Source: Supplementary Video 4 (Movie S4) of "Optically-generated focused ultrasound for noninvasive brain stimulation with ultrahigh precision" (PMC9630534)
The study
The authors build a curved soft pad of candle soot in PDMS that turns a nanosecond laser pulse into a tightly focused ultrasound pulse (about 15 MHz), and test what this ultrasound does to cultured neurons and to the mouse brain.

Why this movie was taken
It is part of the through-skull tests in culture. A piece of mouse skull is embedded in the pad, which sits about 2 mm above rat embryonic (E18) cortical neurons, 10 to 13 days in culture, expressing the calcium sensor GCaMP6f (brighter when calcium rises). One laser pulse (6.7 mJ/cm2) gives a single ultrasound cycle at 57.0 MPa. The focus was aligned beforehand to the centre of the view. Single panel, widefield fluorescence, 10X objective, shown in false colour (dark blue background, brighter signal towards green; no colour scale given). The printed clock runs from -3.05 to 10.25 s; zero is presumably the laser pulse, though this is not stated. Laser light leaked into the image at delivery in a companion movie without skull. Scale bar 50 µm. The white arrow is not explained.

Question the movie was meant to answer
Does calcium in the neurons change after one ultrasound cycle delivered through skull, and if so, in which cells and when?

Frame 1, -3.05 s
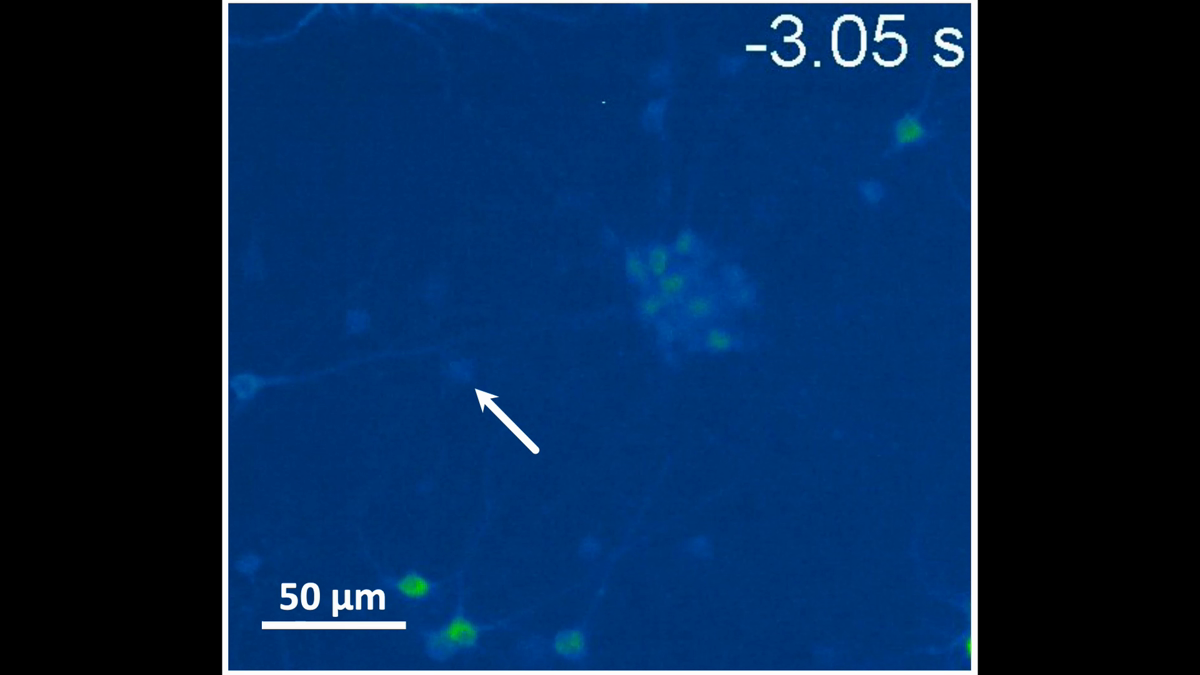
These are rat cortical neurons that have spent 10 to 13 days in culture, long enough in such cultures for axons, dendrites and working synapses to form. A resting neuron holds its cytosolic calcium near 100 nM, more than ten thousand times below the level outside, by pumping calcium out and into stores. Any opening of voltage-gated, synaptic or mechanically sensitive channels, or a tear in the membrane, therefore lets calcium rush in, and GCaMP6f brightens within tens to hundreds of milliseconds. The experiment asks whether one ultrasound cycle, lasting well under a microsecond and sent through skull, can trigger such a rise, directly or through synaptic partners.

Three seconds before the presumed pulse, most neurons look to be at rest: scattered cell bodies are faint, and thin neurites run between some of them. A clump of a dozen or more somata sits near the expected focus, several brighter than their neighbours. The arrowed cell, next to a long neurite from a neighbouring neuron, is barely above background, so a rise there would be easy to see. A few isolated somata are already bright; one frame cannot tell high indicator expression from raised calcium, whether from spontaneous firing or poor health.

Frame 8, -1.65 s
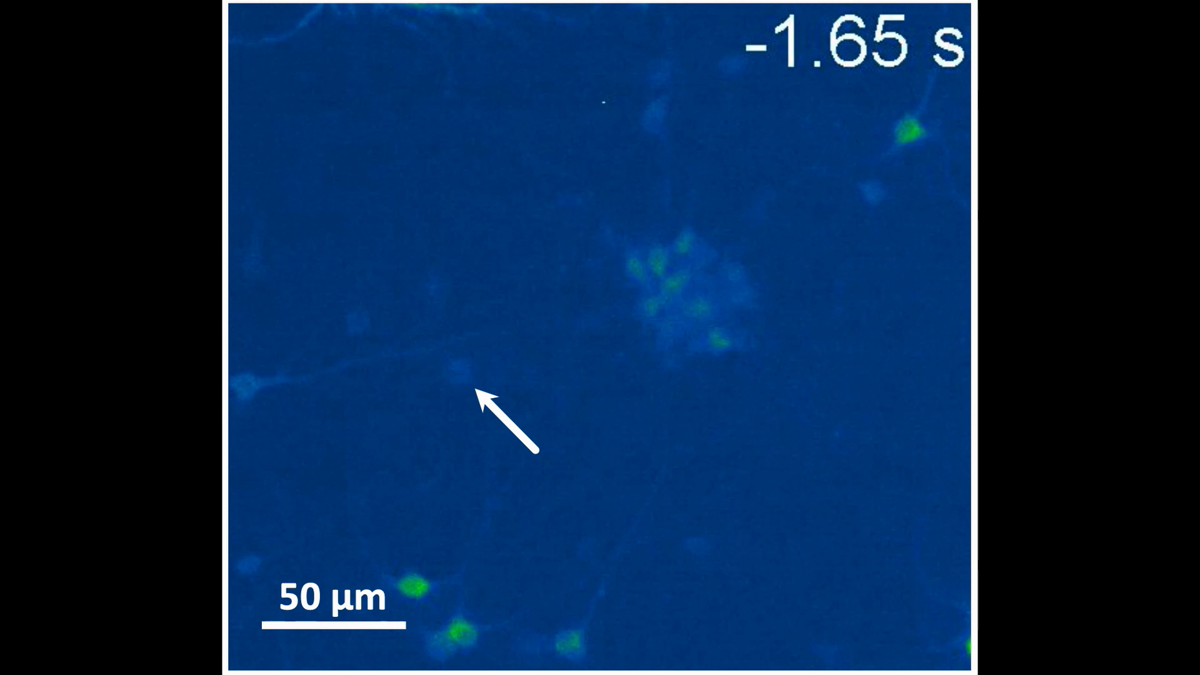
The arrowed neuron and the central clump stay at rest through these 1.4 s, but the culture as a whole is not silent. The bright neuron beyond the clump takes up calcium at about -1.80 s: its soma brightens and is brighter still at -1.65 s, and its process brightens too, so a short burst of spikes probably opened its voltage-gated channels. No pulse has been given, so this rise is spontaneous.

Other cells are clearing calcium. A moderately bright neuron about 90 µm from the arrowed one dims steadily from the first frame, as do faint somata about 38 and 77 µm from the arrowed cell, while the clump and the close neighbour hold their signal. Bleaching would dim all of them, so these cells were probably active shortly before the movie began. Cortical cultures of this age often fire in synchronised bursts; here single cells or small groups act at different times. Part of the brightness of the bright somata is therefore recent activity, and the rest is indicator expression or resting calcium.

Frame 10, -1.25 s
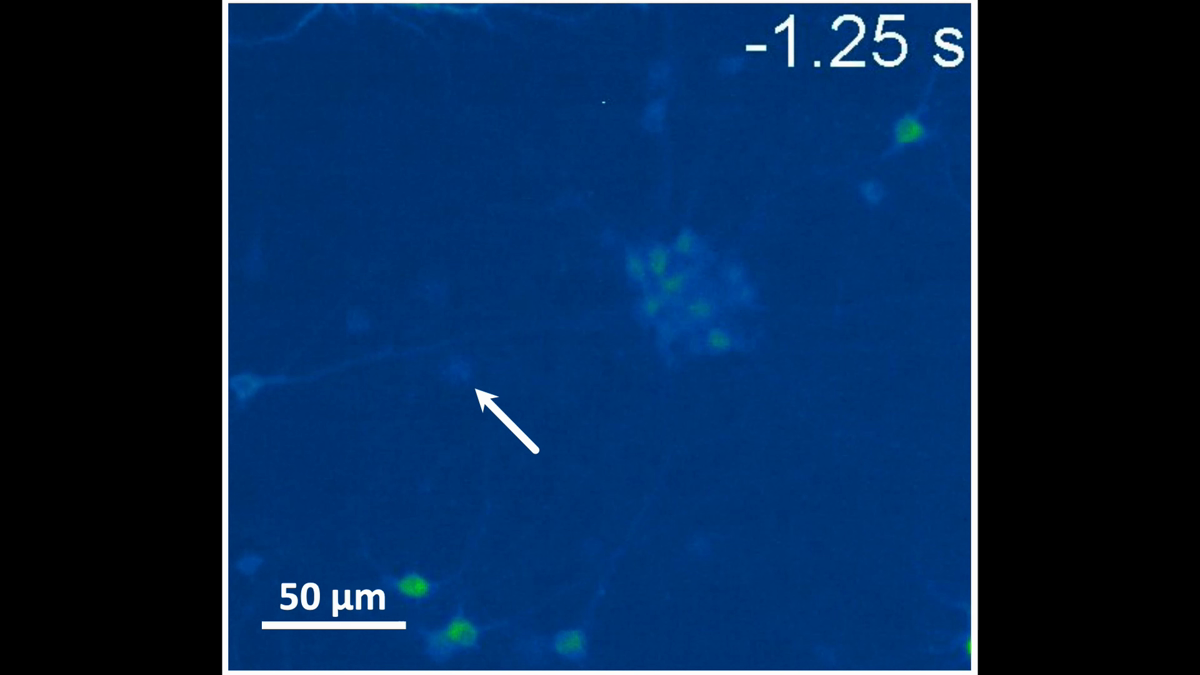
The bright neuron beyond the clump now clears the calcium it took up around -1.80 s: its soma dims over this 0.4 s and its process weakens. This is the decline expected when a short burst ends, pumps and exchangers remove the calcium, and GCaMP6f lets it go over hundreds of milliseconds.

The neuron about 90 µm from the arrowed one also keeps dimming slowly, still recovering from activity before the movie. The arrowed cell stays barely above background, and no soma in the central clump rises on its own or with its neighbours. This quiet does not prove electrical silence in them: a single spike can give a GCaMP6f signal too small to see in widefield at this magnification, especially in faint cells. It does argue against strong bursts in the arrowed cell, so a large rise there soon after the pulse would stand out.

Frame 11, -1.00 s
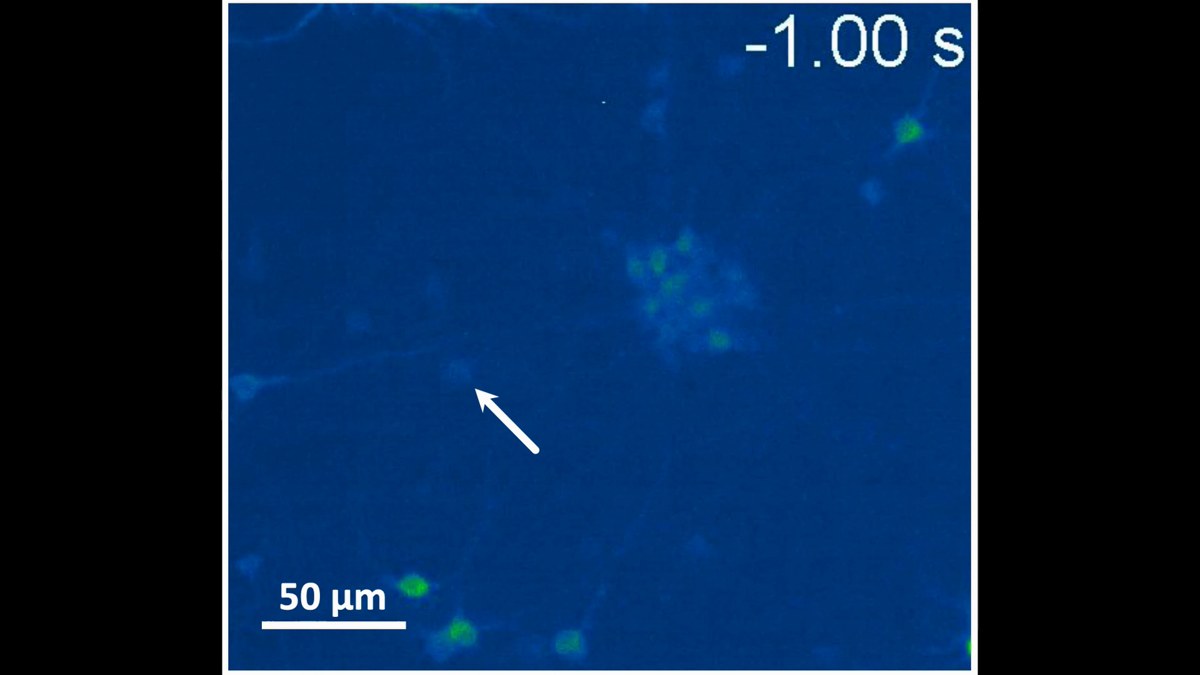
No neuron starts a visible calcium rise in this quarter-second, and the recently active ones go on recovering. The bright neuron beyond the clump dims further toward its level before the -1.80 s rise, and the neuron about 90 µm from the arrowed one stays on its slow decline. GCaMP6f approaches its peak within roughly 50 to 200 ms of a burst of spikes, so a strong burst starting early in this interval should already show. The arrowed cell is as faint as before.

The clump adds a little: its somata are packed against one another and probably share many synaptic contacts, so spontaneous firing there would be likely to recruit neighbours. None brightens, not even after the bright neuron's burst, and the differences between them persist. That fits stable differences in indicator expression or resting calcium better than ongoing bursts in one clump cell after another.

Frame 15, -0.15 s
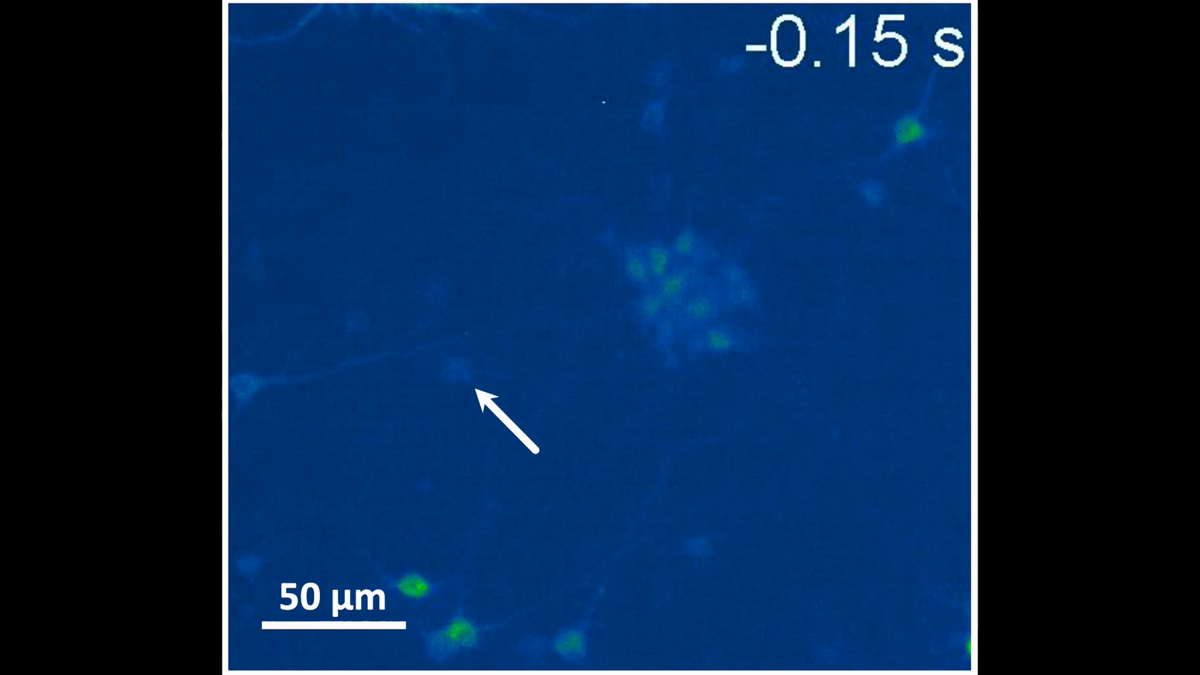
The arrowed neuron enters stimulation at rest, but some other cells do not. A faint soma about 105 µm from it brightens at -0.40 s and is brighter at -0.15 s, and the bright neuron beyond the clump, after returning to its earlier level, starts to brighten again at -0.15 s together with its process. Both rises begin before the pulse, so spontaneous firing is their likely cause. The neuron about 90 µm from the arrowed one is meanwhile still slowly clearing calcium.

The arrowed cell's signal is steady across nearly 3 s of baseline, as is the clump's, which argues against calcium slowly leaking into these cells under the imaging light or from the pad above them. Its faintness fits how GCaMP6f works: with little calcium bound it fluoresces weakly, so a faint soma may hold low calcium, little indicator, or both. A rise there just after zero could not be blamed on activity already visible in that cell, but in a culture that fires spontaneously one trial cannot exclude coincidence.

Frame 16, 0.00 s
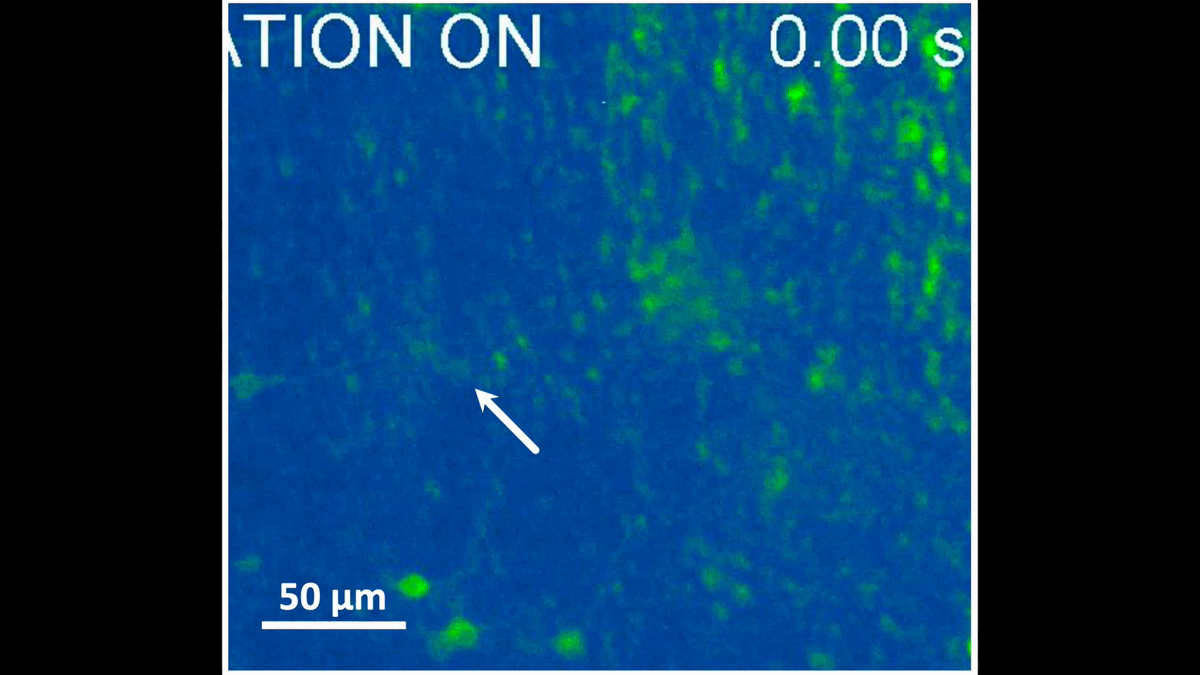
The neurons receive the ultrasound cycle in this frame: a caption ending "ATION ON" appears at 0.00 s, supporting zero as the pulse. Sound crosses the 2 mm from pad to cells in under 2 µs, so membranes at the focus have probably already been compressed and stretched, and any channel or membrane opening has begun.

Whether calcium is rising cannot be read yet. Bright patches cover areas where no cell was visible 0.15 s earlier, densest beyond the clump rather than at the expected focus, and the background lifts everywhere. Neurons cannot appear in empty areas, so this is most likely leaked laser light, as in the companion movie. The clump and the already bright somata also look brighter, as added light alone would make them. The arrowed cell stands out no more than the patches around it. A true GCaMP6f response should outlast the flash and keep the shape of a soma.

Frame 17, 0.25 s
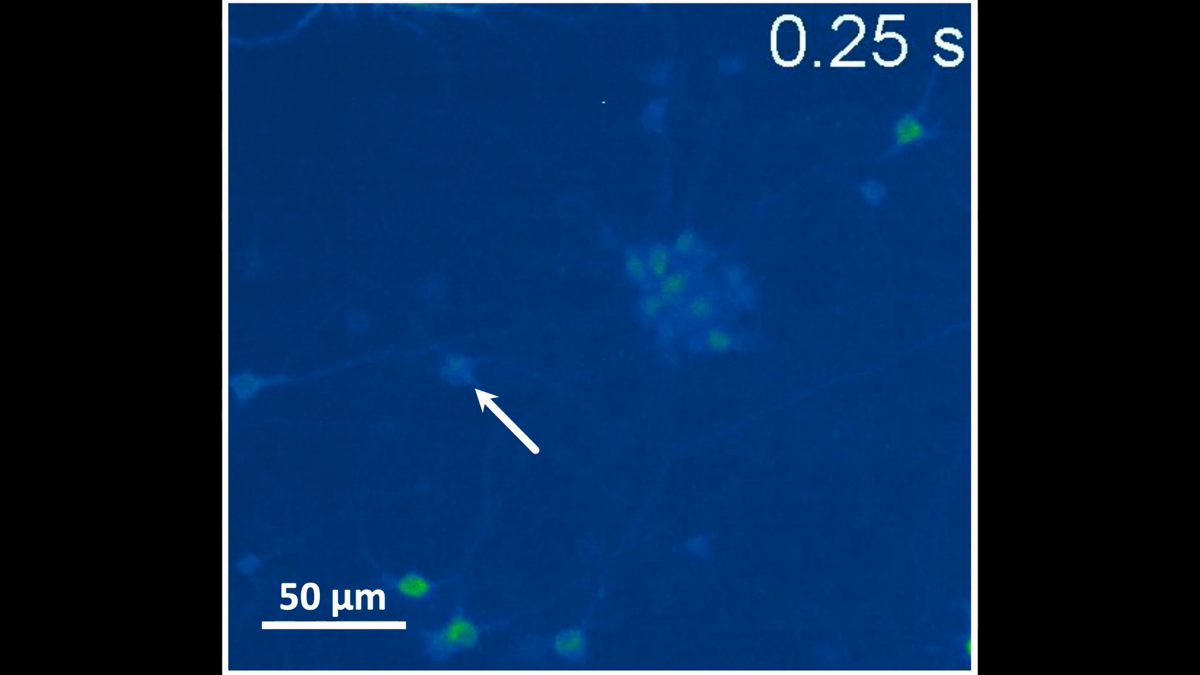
The arrowed neuron already holds more calcium a quarter of a second after the pulse. Its soma is clearly brighter than at -0.15 s, far beyond its baseline flicker, while the background and clump have returned to their earlier levels, so leftover laser light does not explain it. The gain is still small compared with a strong burst at its peak. A slow climb would suggest entry that builds up through channels or a small membrane leak, release from stores, or firing that has only begun.

A long neurite running past the clump to the margin of the view also becomes faintly brighter. Its cell body cannot be identified; it may be an axon of the arrowed cell or of a cell outside the view.

The patches between cells have vanished while somata and neurites remain, supporting laser leak as their source. The clump does not rise, so there is no large, shared response, and the visible cells show no gross rupture. The faint soma that brightened just before the pulse stays bright.

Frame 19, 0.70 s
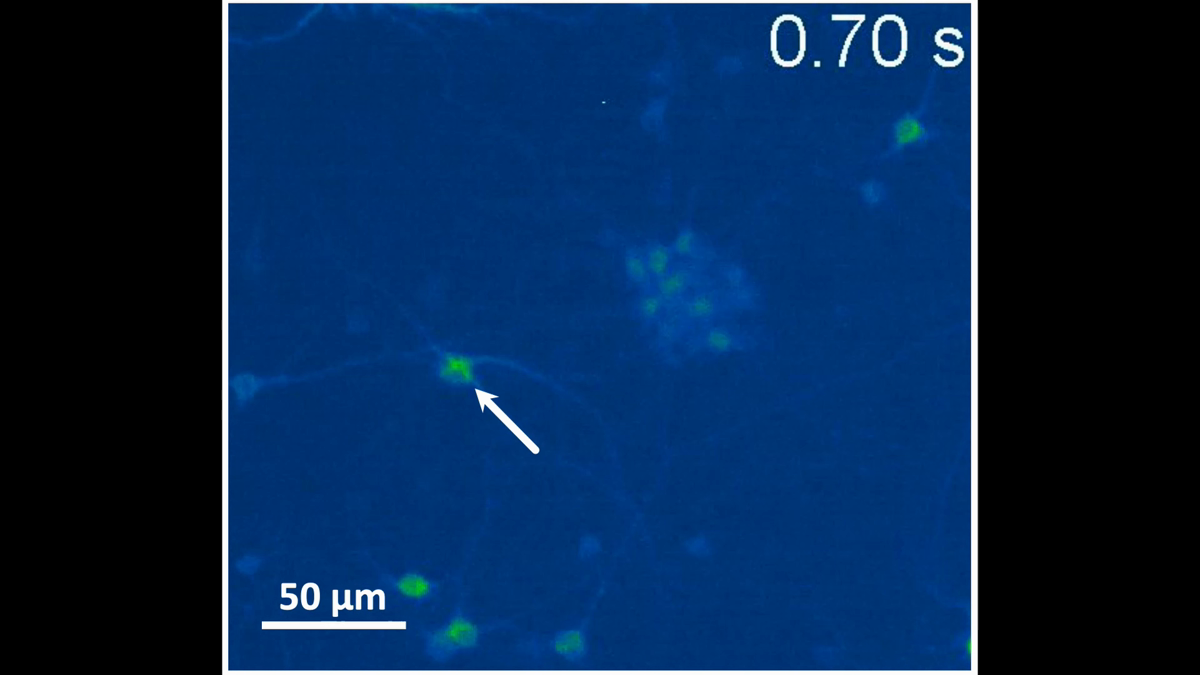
The arrowed neuron's calcium is now climbing steeply from the small rise at 0.25 s. Its soma brightens markedly by 0.45 s and further by 0.70 s, so it carries working sensor and was faint earlier partly because its calcium was low.

Its processes brighten too: first the near part of a long curved neurite, then tens of micrometres more, along with a thinner one on the other side. Calcium would diffuse only a few micrometres in that time, so it is probably entering along the neurite, most simply through voltage-gated channels opened by repeated spikes. In cultures of the same age, tetrodotoxin abolished calcium responses to trains of ultrasound from a fibre (PMC8277806). Sustained entry through mechanosensitive channels or a small leak remains possible.

The clump and the close neighbour do not brighten, which argues against a network-wide burst. A faint soma about 77 µm away does rise, clearly but weakly. Its rise could be driven by the pulse, but this soma was dimming from an earlier rise at the movie's start, so it may be firing spontaneously. The bright neuron beyond the clump also brightens at 0.70 s, as it did before the pulse.

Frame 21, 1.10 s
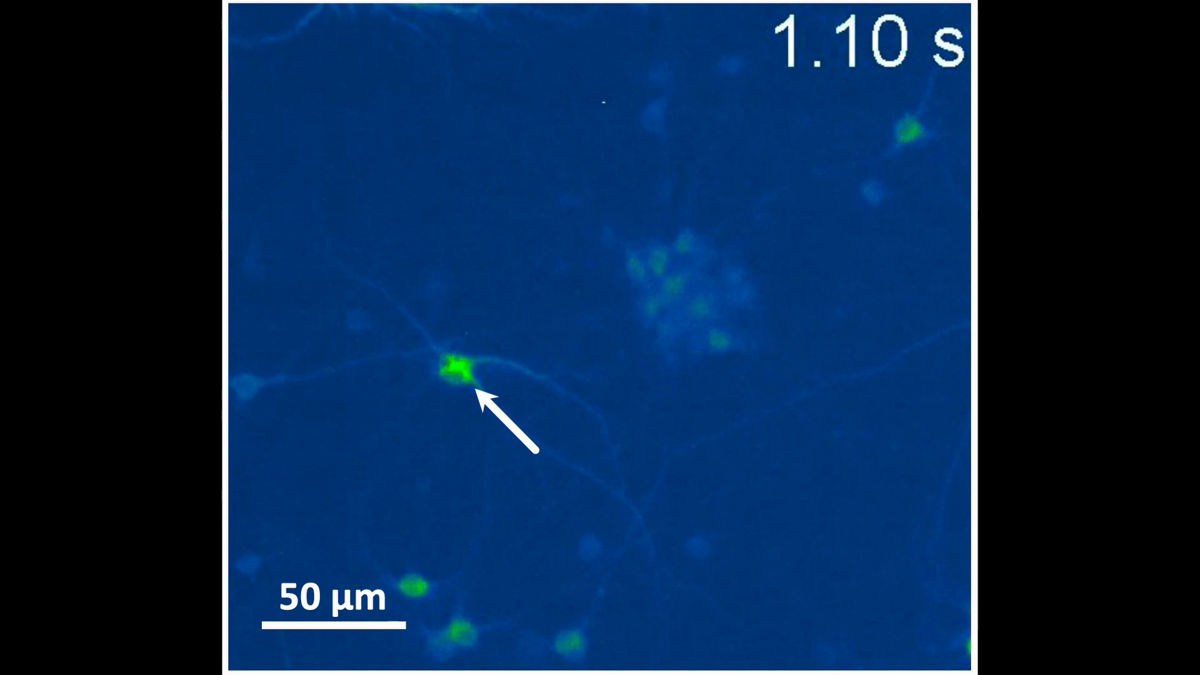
The arrowed neuron is still gaining calcium more than a second after the pulse. Its soma brightens again by 0.85 s and further by 1.10 s, so entry or release still outpaces the pumps. A single brief burst at zero should already be fading, so prolonged firing, continuing entry through channels or a small leak, or store release fits better. The soma keeps its outline, with no sign of gross rupture, though a small tear is not excluded.

The rise now involves much of the cell: the curved neurite and the thin one opposite grow clearer. A third process leaves the soma toward the arrow and probably continues as the fine neurite beyond it, which also brightens. Such breadth favours spikes opening voltage-gated channels throughout.

The long neurite past the clump strengthens by 1.10 s, and another at the margin of the view rises with it, so at least one more axon or dendrite is active. The faint soma about 77 µm away peaks near 0.85 s and starts to dim, as after a short burst. The clump and close neighbour still do not rise.

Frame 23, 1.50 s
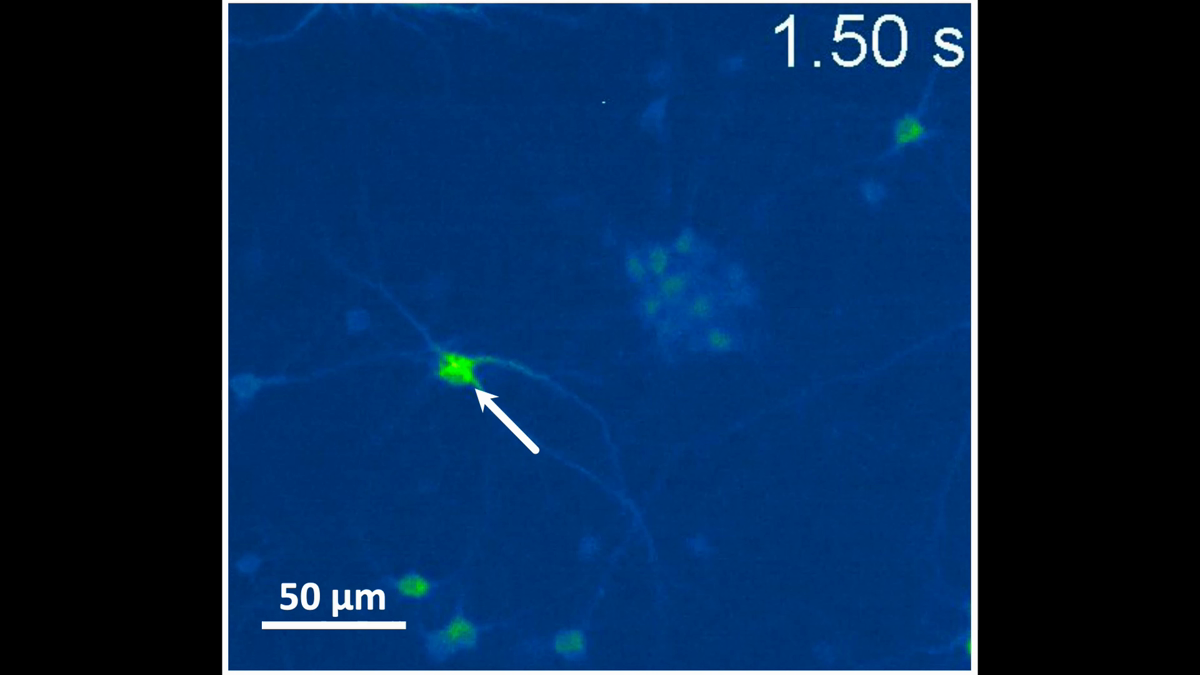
The arrowed neuron is still accumulating calcium 1.5 s after the pulse, with no sign yet that pumps have caught up. Its soma gains a little by 1.25 s and more by 1.50 s: strong signal spreads through most of the cell body, and one inner spot goes higher still. The dimmer rim may simply be thinner cytoplasm.

The processes keep rising with it. The near part of the curved neurite brightens, as does the base of the thin one opposite, whose far end now shows branches. This parallel climb fits continued firing, with voltage-gated entry across the cell. Slow entry through ultrasound-opened channels or a small tear could be depolarising it, but the images cannot separate these.

Other cells are active as well. A faint soma about 38 µm away brightens by 1.25 s, more than a second after the pulse, and the bright neuron beyond the clump brightens at 1.50 s. Synaptic drive from the arrowed cell could cause the nearer rise; spontaneous firing, which both cells show signs of before the pulse, explains either. The long neurite past the clump stays near its highest level. The clump and close neighbour remain unchanged.

